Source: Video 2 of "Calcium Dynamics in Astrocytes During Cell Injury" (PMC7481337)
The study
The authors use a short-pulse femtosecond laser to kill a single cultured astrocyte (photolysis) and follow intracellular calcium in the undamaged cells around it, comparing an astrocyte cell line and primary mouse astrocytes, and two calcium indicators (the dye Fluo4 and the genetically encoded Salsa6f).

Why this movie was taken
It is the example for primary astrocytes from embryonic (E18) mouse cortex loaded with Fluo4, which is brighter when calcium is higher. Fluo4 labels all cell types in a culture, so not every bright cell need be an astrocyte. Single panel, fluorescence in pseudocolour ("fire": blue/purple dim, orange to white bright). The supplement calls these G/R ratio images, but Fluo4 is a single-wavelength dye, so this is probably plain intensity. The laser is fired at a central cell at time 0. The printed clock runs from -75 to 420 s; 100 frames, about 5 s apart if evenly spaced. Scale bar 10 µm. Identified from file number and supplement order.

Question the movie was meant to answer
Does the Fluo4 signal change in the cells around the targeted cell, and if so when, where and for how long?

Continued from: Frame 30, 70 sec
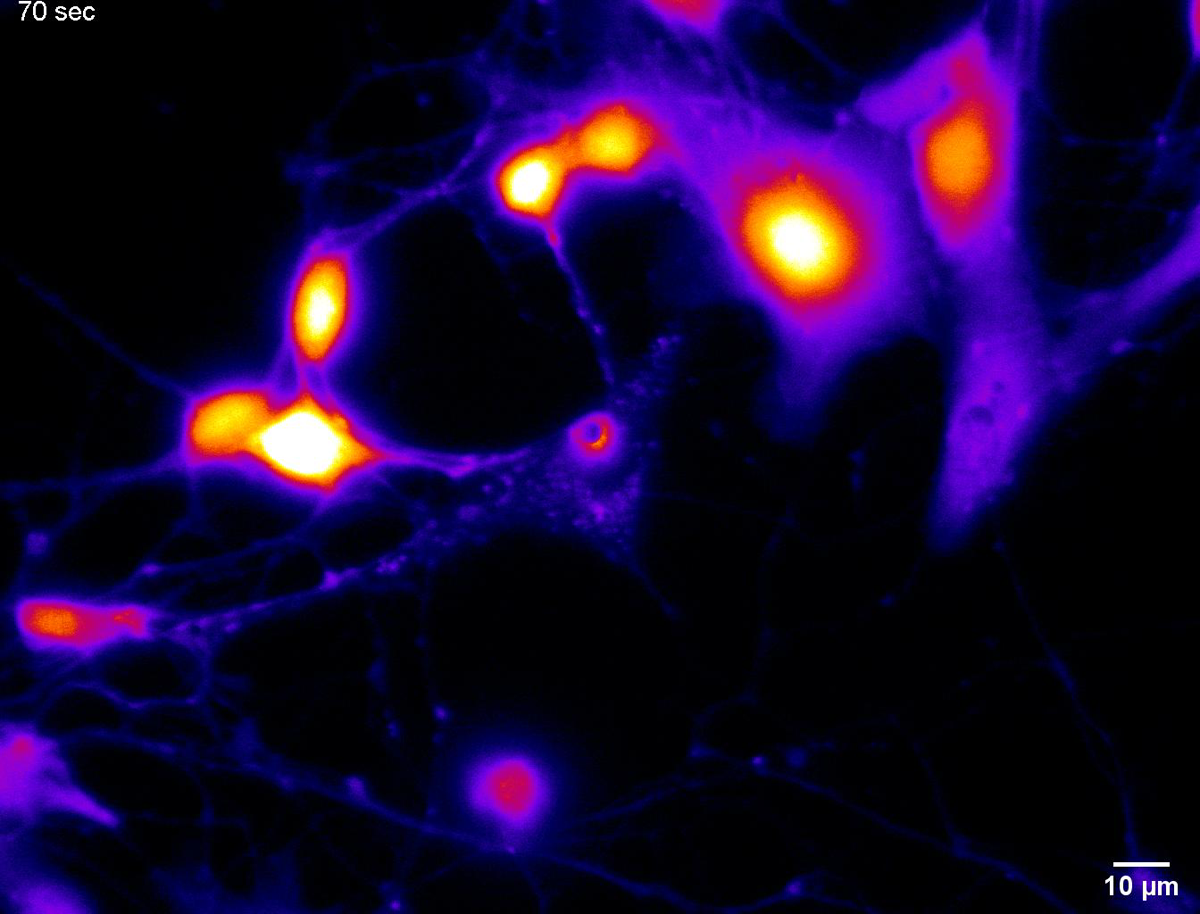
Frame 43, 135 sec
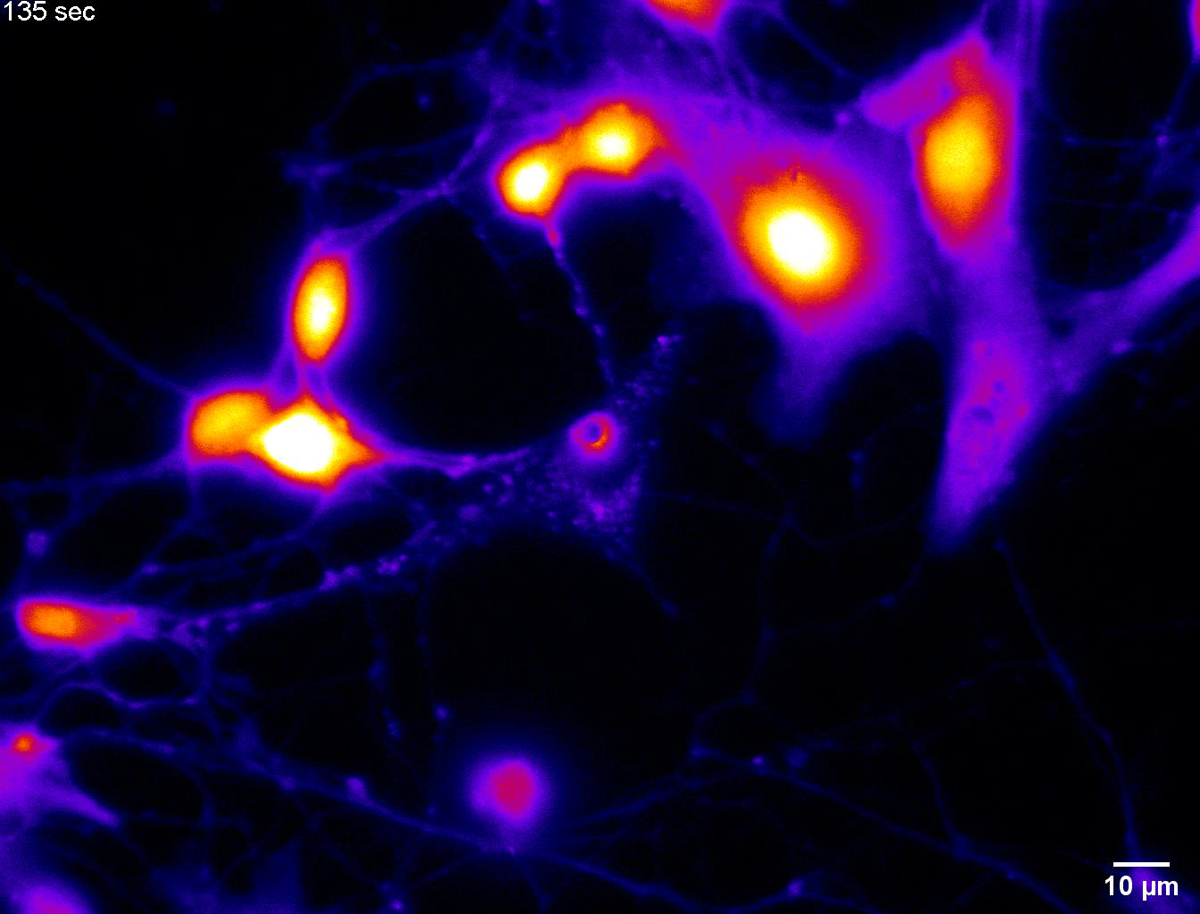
Some probable astrocytes are in a second, much slower calcium rise, and they do not rise together. The elongated cell's upper body leads: it has been climbing since about 45 s and by 135 s is almost a fifth above its 65 s level, without a plateau. Its lower end and the cell at the lower left corner gain a little more than a tenth. The large astrocyte is nearly flat: its saturated centre widens again only because the whole field brightens by about 14% in one frame at 90 s, undoing the 70 s dip. The left-edge responder is still below its 65 s level, although a compact bright spot of unknown nature appears in it.

A cell in the lower right corner fires a separate transient, about doubling by 90 s and ending by about 105 s. It also rose before the injury, so this is probably spontaneous activity.

No travelling front is visible. A shallow rise over tens of seconds probably reflects calcium entry, perhaps store-operated: in human astrocytes stimulated with ATP the sustained phase needs entry with store-operated properties (PMC5601250). Renewed purinergic signalling remains possible. The isolated round cell fades throughout.

The target's pit and trapped grains persist. The process joining it to the nearer paired small cell is becoming beaded along its length.

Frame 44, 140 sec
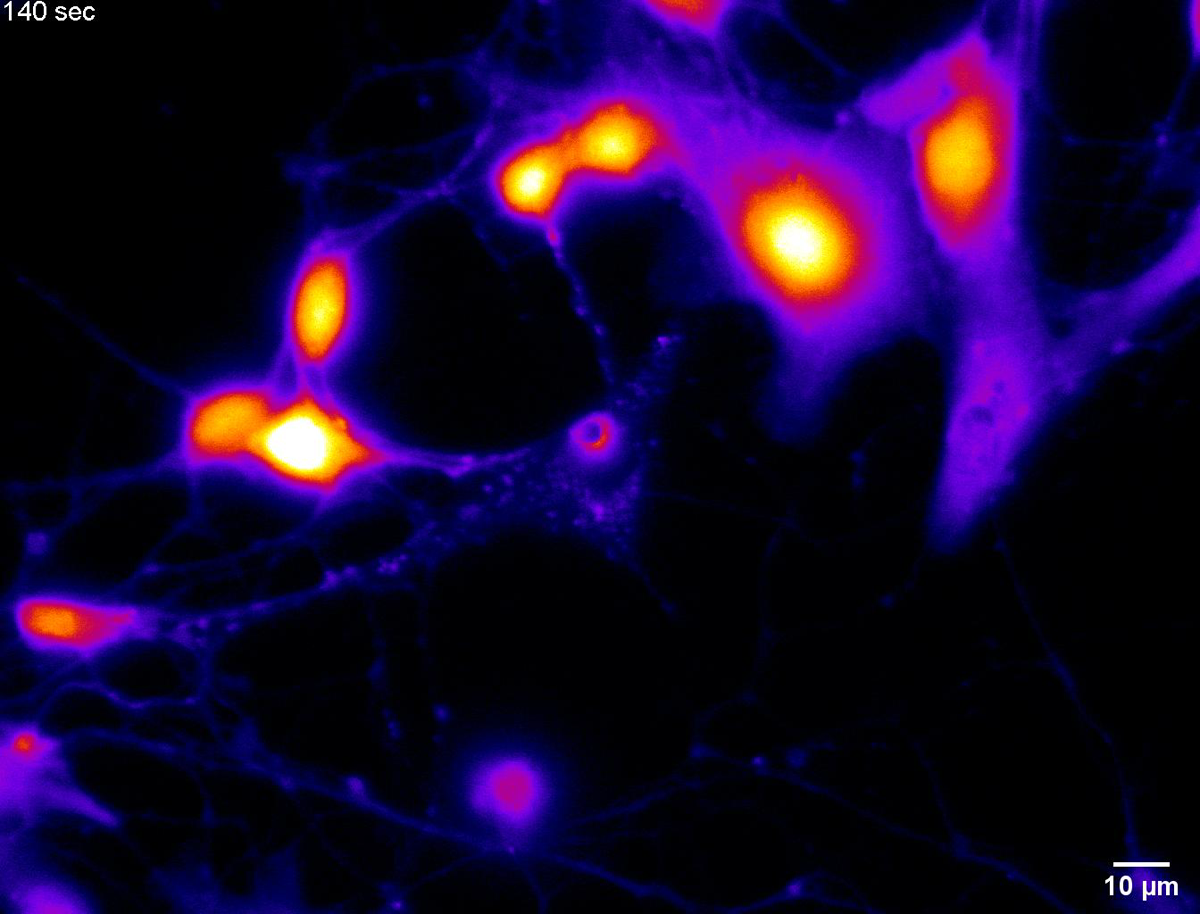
The surviving cells show no calcium change that can be trusted over these 5 s, and the slow second elevation has probably not ended. Fluo4 drops in one step in the large astrocyte, whose saturated centre shrinks, and in both parts of the elongated cell. It also drops in the small clustered and paired cells, the isolated round cell and the distant neurites. Even the target's trapped grains dim, although a dead, leaky cell is not clearing calcium by pumping. The typical loss is about 12%. Unconnected cells are unlikely to remove calcium in such synchrony, so a fall in illumination is the likelier cause, as at 70 s. The small dark, probably vacuolar spots in the elongated cell's lower end stay sharp, which makes a focus shift less likely.

Whether calcium is now rising or falling must be judged from differences between cells, not from the absolute brightness.

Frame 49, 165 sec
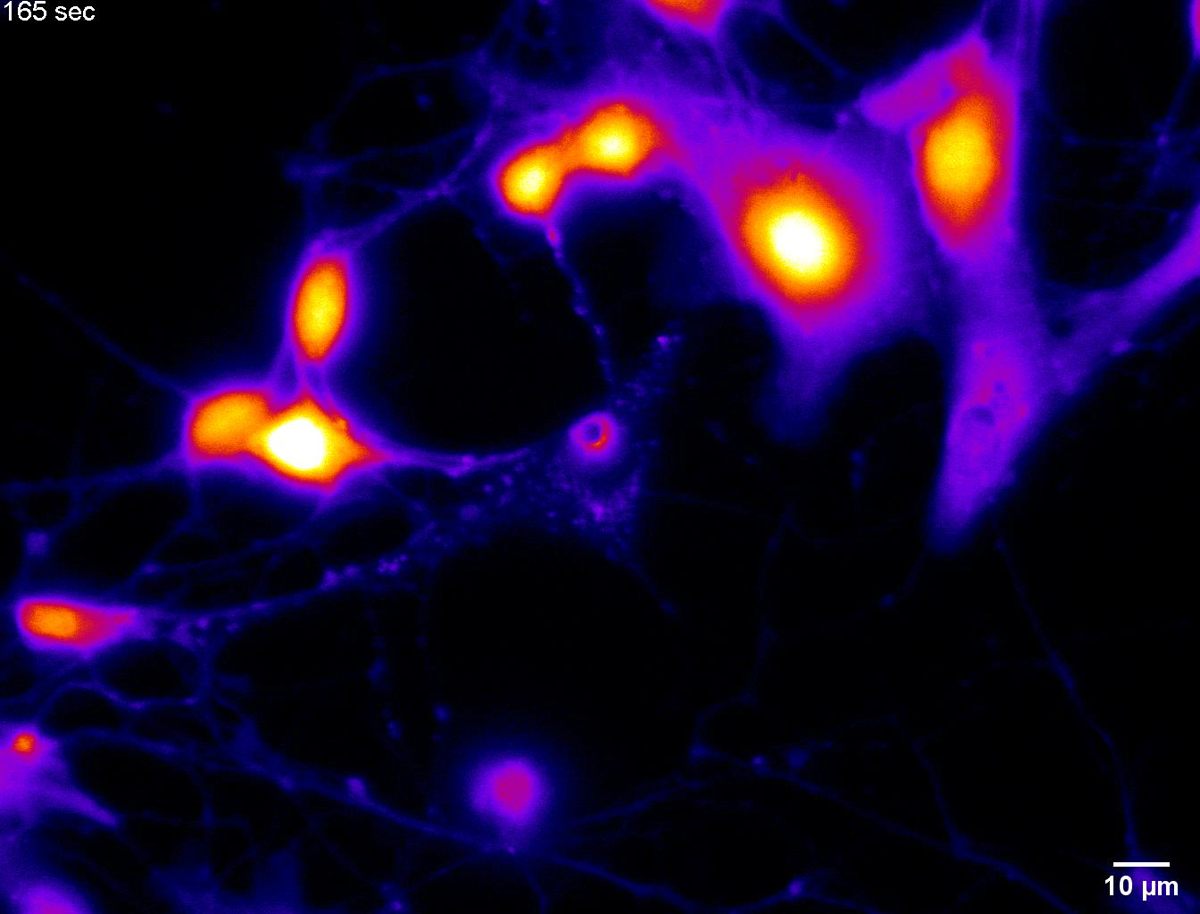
The elongated cell keeps raising calcium after the 140 s drop, and the large astrocyte now starts to do the same. Over 25 s Fluo4 gains about 6-7% in the elongated cell's upper body and in the cytoplasm around the oval in its lower end, and about 5% around the large astrocyte's core, whose saturated centre widens. The left-edge responder also gains. The isolated round cell and the target's trapped grains barely change, which points to a small real gain in the flat cells rather than simple recovery from the dip.

The two paired small cells part company: the one whose process reaches the target keeps losing signal, while its partner gains. The first may be clearing calcium or losing dye, and the partner lies against the large astrocyte's lamella, which may add to its brightness.

A slow rise without oscillation suggests that calcium supply slightly exceeds removal. Sustained entry, possibly store-operated, working against membrane pumps and SERCA would do this, but lingering ATP signalling is also possible. No front or newly recruited cell appears. The dead target keeps its pit and grains and shows no recovery.

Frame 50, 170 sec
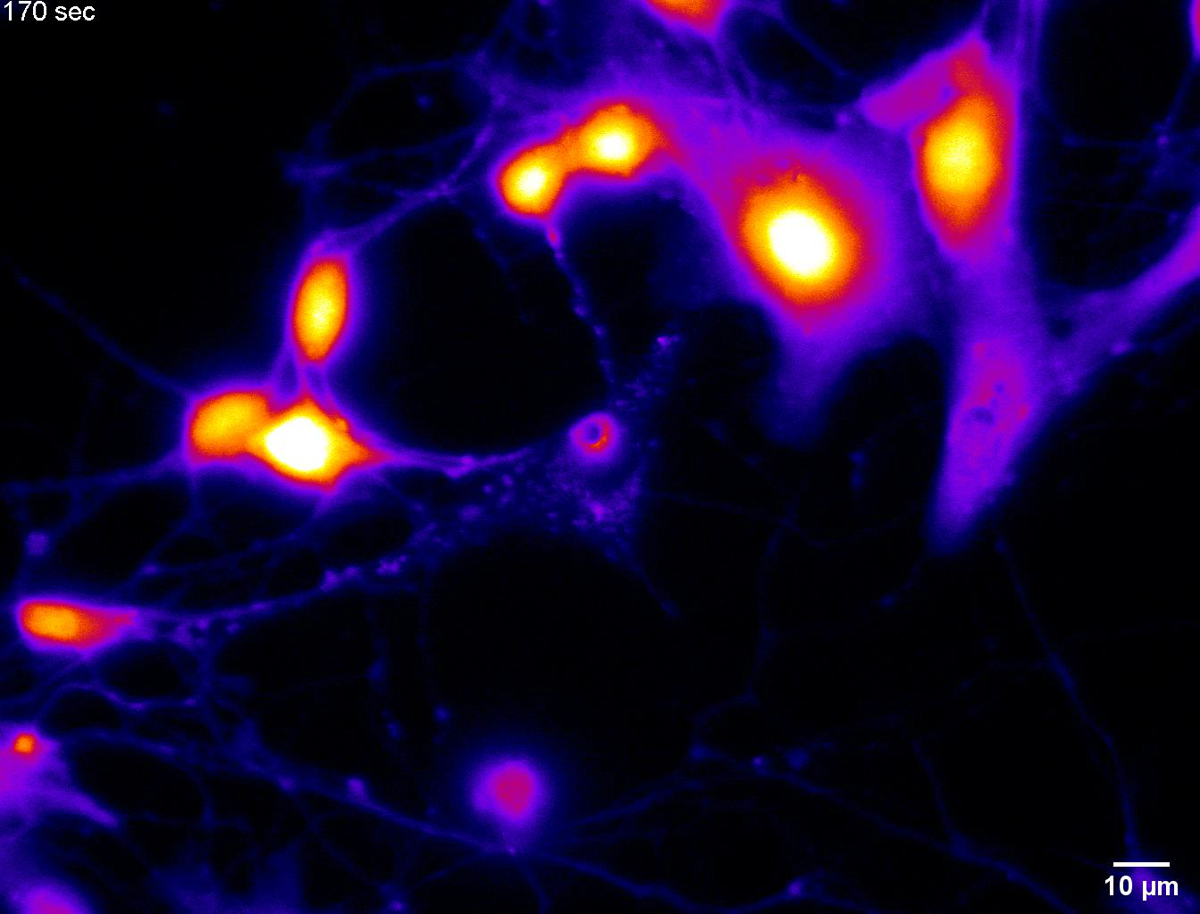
The surviving cells show no new calcium event that can be trusted here; the slow rise in the probable astrocytes most likely just continues. Fluo4 steps up within 5 s in the large astrocyte, whose saturated centre widens, and in the elongated cell's upper body and lower end. But the clustered and paired small cells brighten too, and so do the isolated round cell, which is otherwise fading, and the dead target's remnant, each by about 5-8%. Cells this different are unlikely to admit or release calcium in the same instant, without a front and with no new stimulus, and a leaky corpse cannot do so at all, so the step is probably illumination returning after the 140 s drop. The widening centre exaggerates it, because a small gain near saturation pushes many pixels over the limit.

A modest real rise in the flat cells could be hidden within this step. If so, it should persist and grow relative to the round cell.

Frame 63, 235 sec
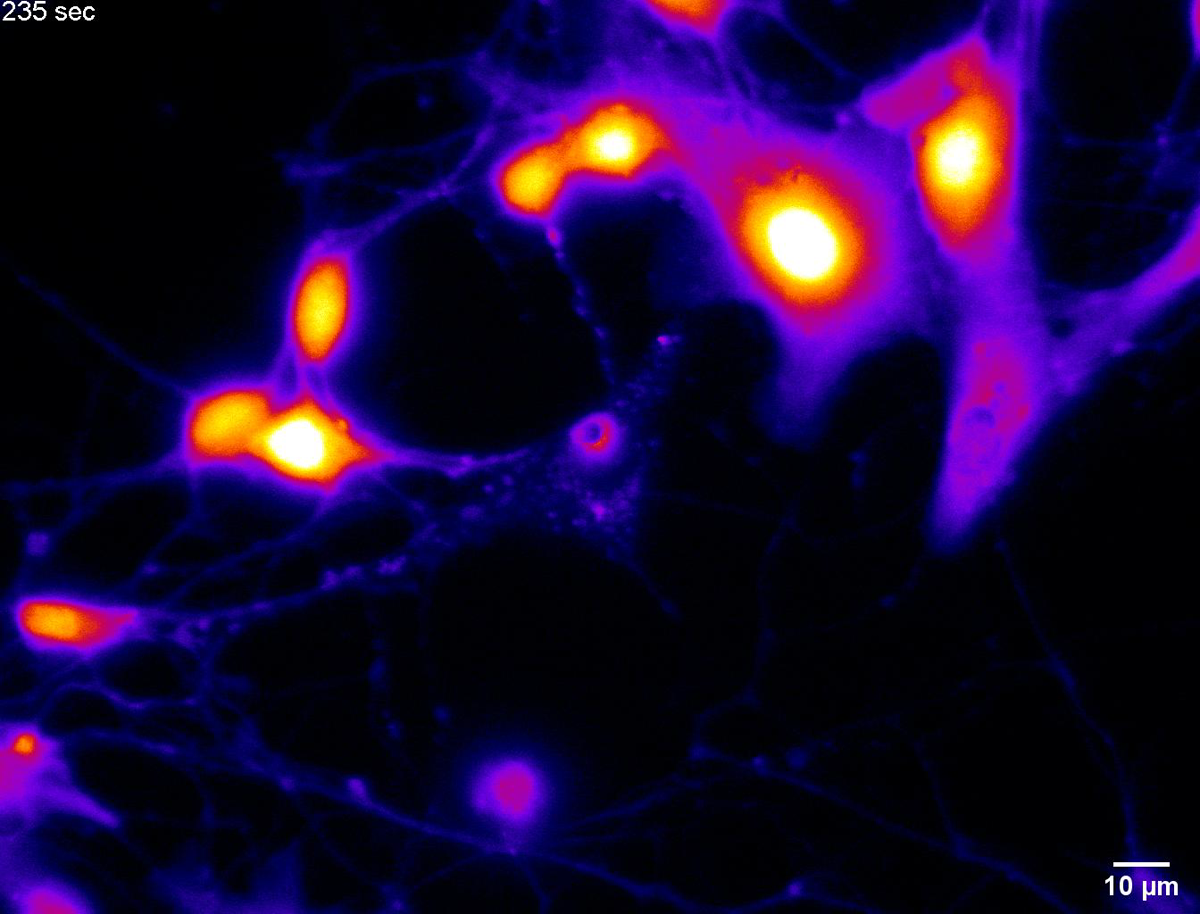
The flat, probable astrocytes keep raising calcium slowly across the field. The gain is not confined to thick cores: it is about 7-8% in the large astrocyte's rim and lamella, about 10% in both the upper body and lower end of the elongated cell, and more in the process running beyond it. Flat cells at the left edge and lower left corner also gain. The elongated cell's core begins to saturate by 235 s. Meanwhile the isolated round cell loses nearly a tenth, so a general illumination rise does not explain it. A gain in thin and thick regions alike also argues against the upper body merely thickening and concentrating dye.

Slow calcium entry or lingering purinergic signalling that slightly exceeds pumping would fit. No front or oscillation appears.

The paired small cell whose process reaches the target behaves differently. Its signal falls by about 14%, and the process is now broken into a row of beads, while its partner stays bright and other neurites keep their form. Beading is a known response of neurites to mechanical stress and injury, and can be rapid and partly reversible (PMC7886671), so this process has probably been injured through its contact with the target. The dead target keeps its pit and grains.

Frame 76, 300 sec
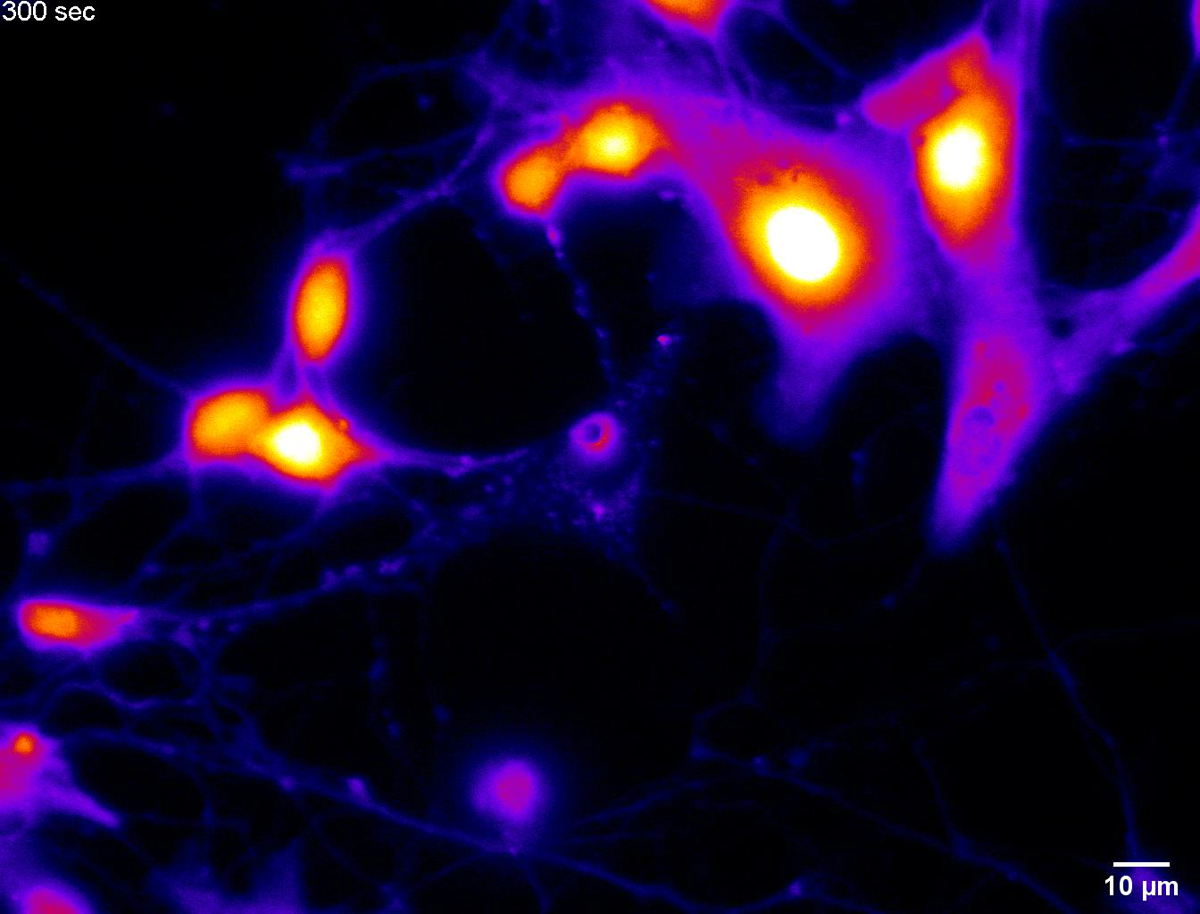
The flat, probable astrocytes go on raising calcium five minutes after the injury, and they are separating from the small cells. The elongated cell's core reaches saturation, and its lower end, the process beyond it and the large astrocyte's lamella and rim each gain roughly another tenth. The flat cells at the left edge and lower left corner climb with them, so this is a field-wide behaviour of flat cells. Over the same interval the paired small cells fade, the one touching the target by about 17%, and the isolated round cell loses a few per cent, as bleaching, dye loss or a calcium decline would produce.

This divergence supports entry or release running slightly ahead of pumping in the flat cells. Small dark spots lie beside the large astrocyte's core and at the edge of the elongated cell's upper body. They are probably vacuoles that exclude dye, but those beside the large astrocyte's core were already visible before the laser shot, so they are not good evidence of injury.

The beads along the process between the paired cell and the target stand out further as the stretches between them dim. No wave or oscillation appears, and the dead target does not recover.

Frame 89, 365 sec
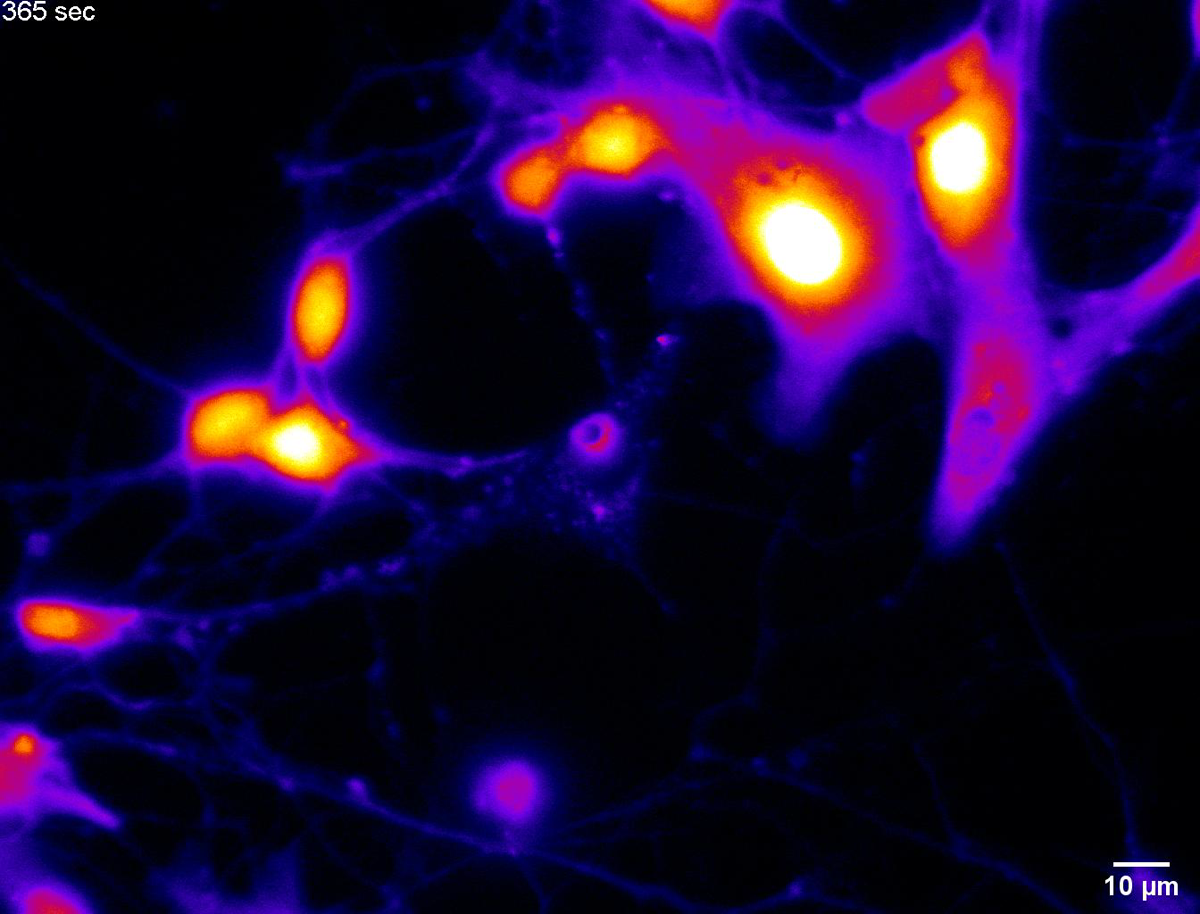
The flat, probable astrocytes are still slowly accumulating cytosolic calcium six minutes after the injury, so they are not merely holding a plateau. Saturated signal spreads over both thick, probably nuclear cores, and the unsaturated rim of the large astrocyte and the cytoplasm around the oval in the elongated cell's lower end each gain about 11-13%. The oval itself hardly changes, so it stands out again as darker. The isolated round cell stays level, arguing against a general brightness increase, while the paired small cell that touches the target loses another tenth. One clustered small cell now edges upward, so the split between flat and small cells is not absolute.

So gradual a climb, with no front or oscillation, suggests that entry or store leak slightly exceeds pumping. Store-operated entry remains possible, but so does failing calcium control from laser or imaging stress. The dark, probably vacuolar spots at the edge of the upper body and beside the large astrocyte's core persist; they do not decide between these. The dead target stays unchanged, its pit and trapped grains in place.

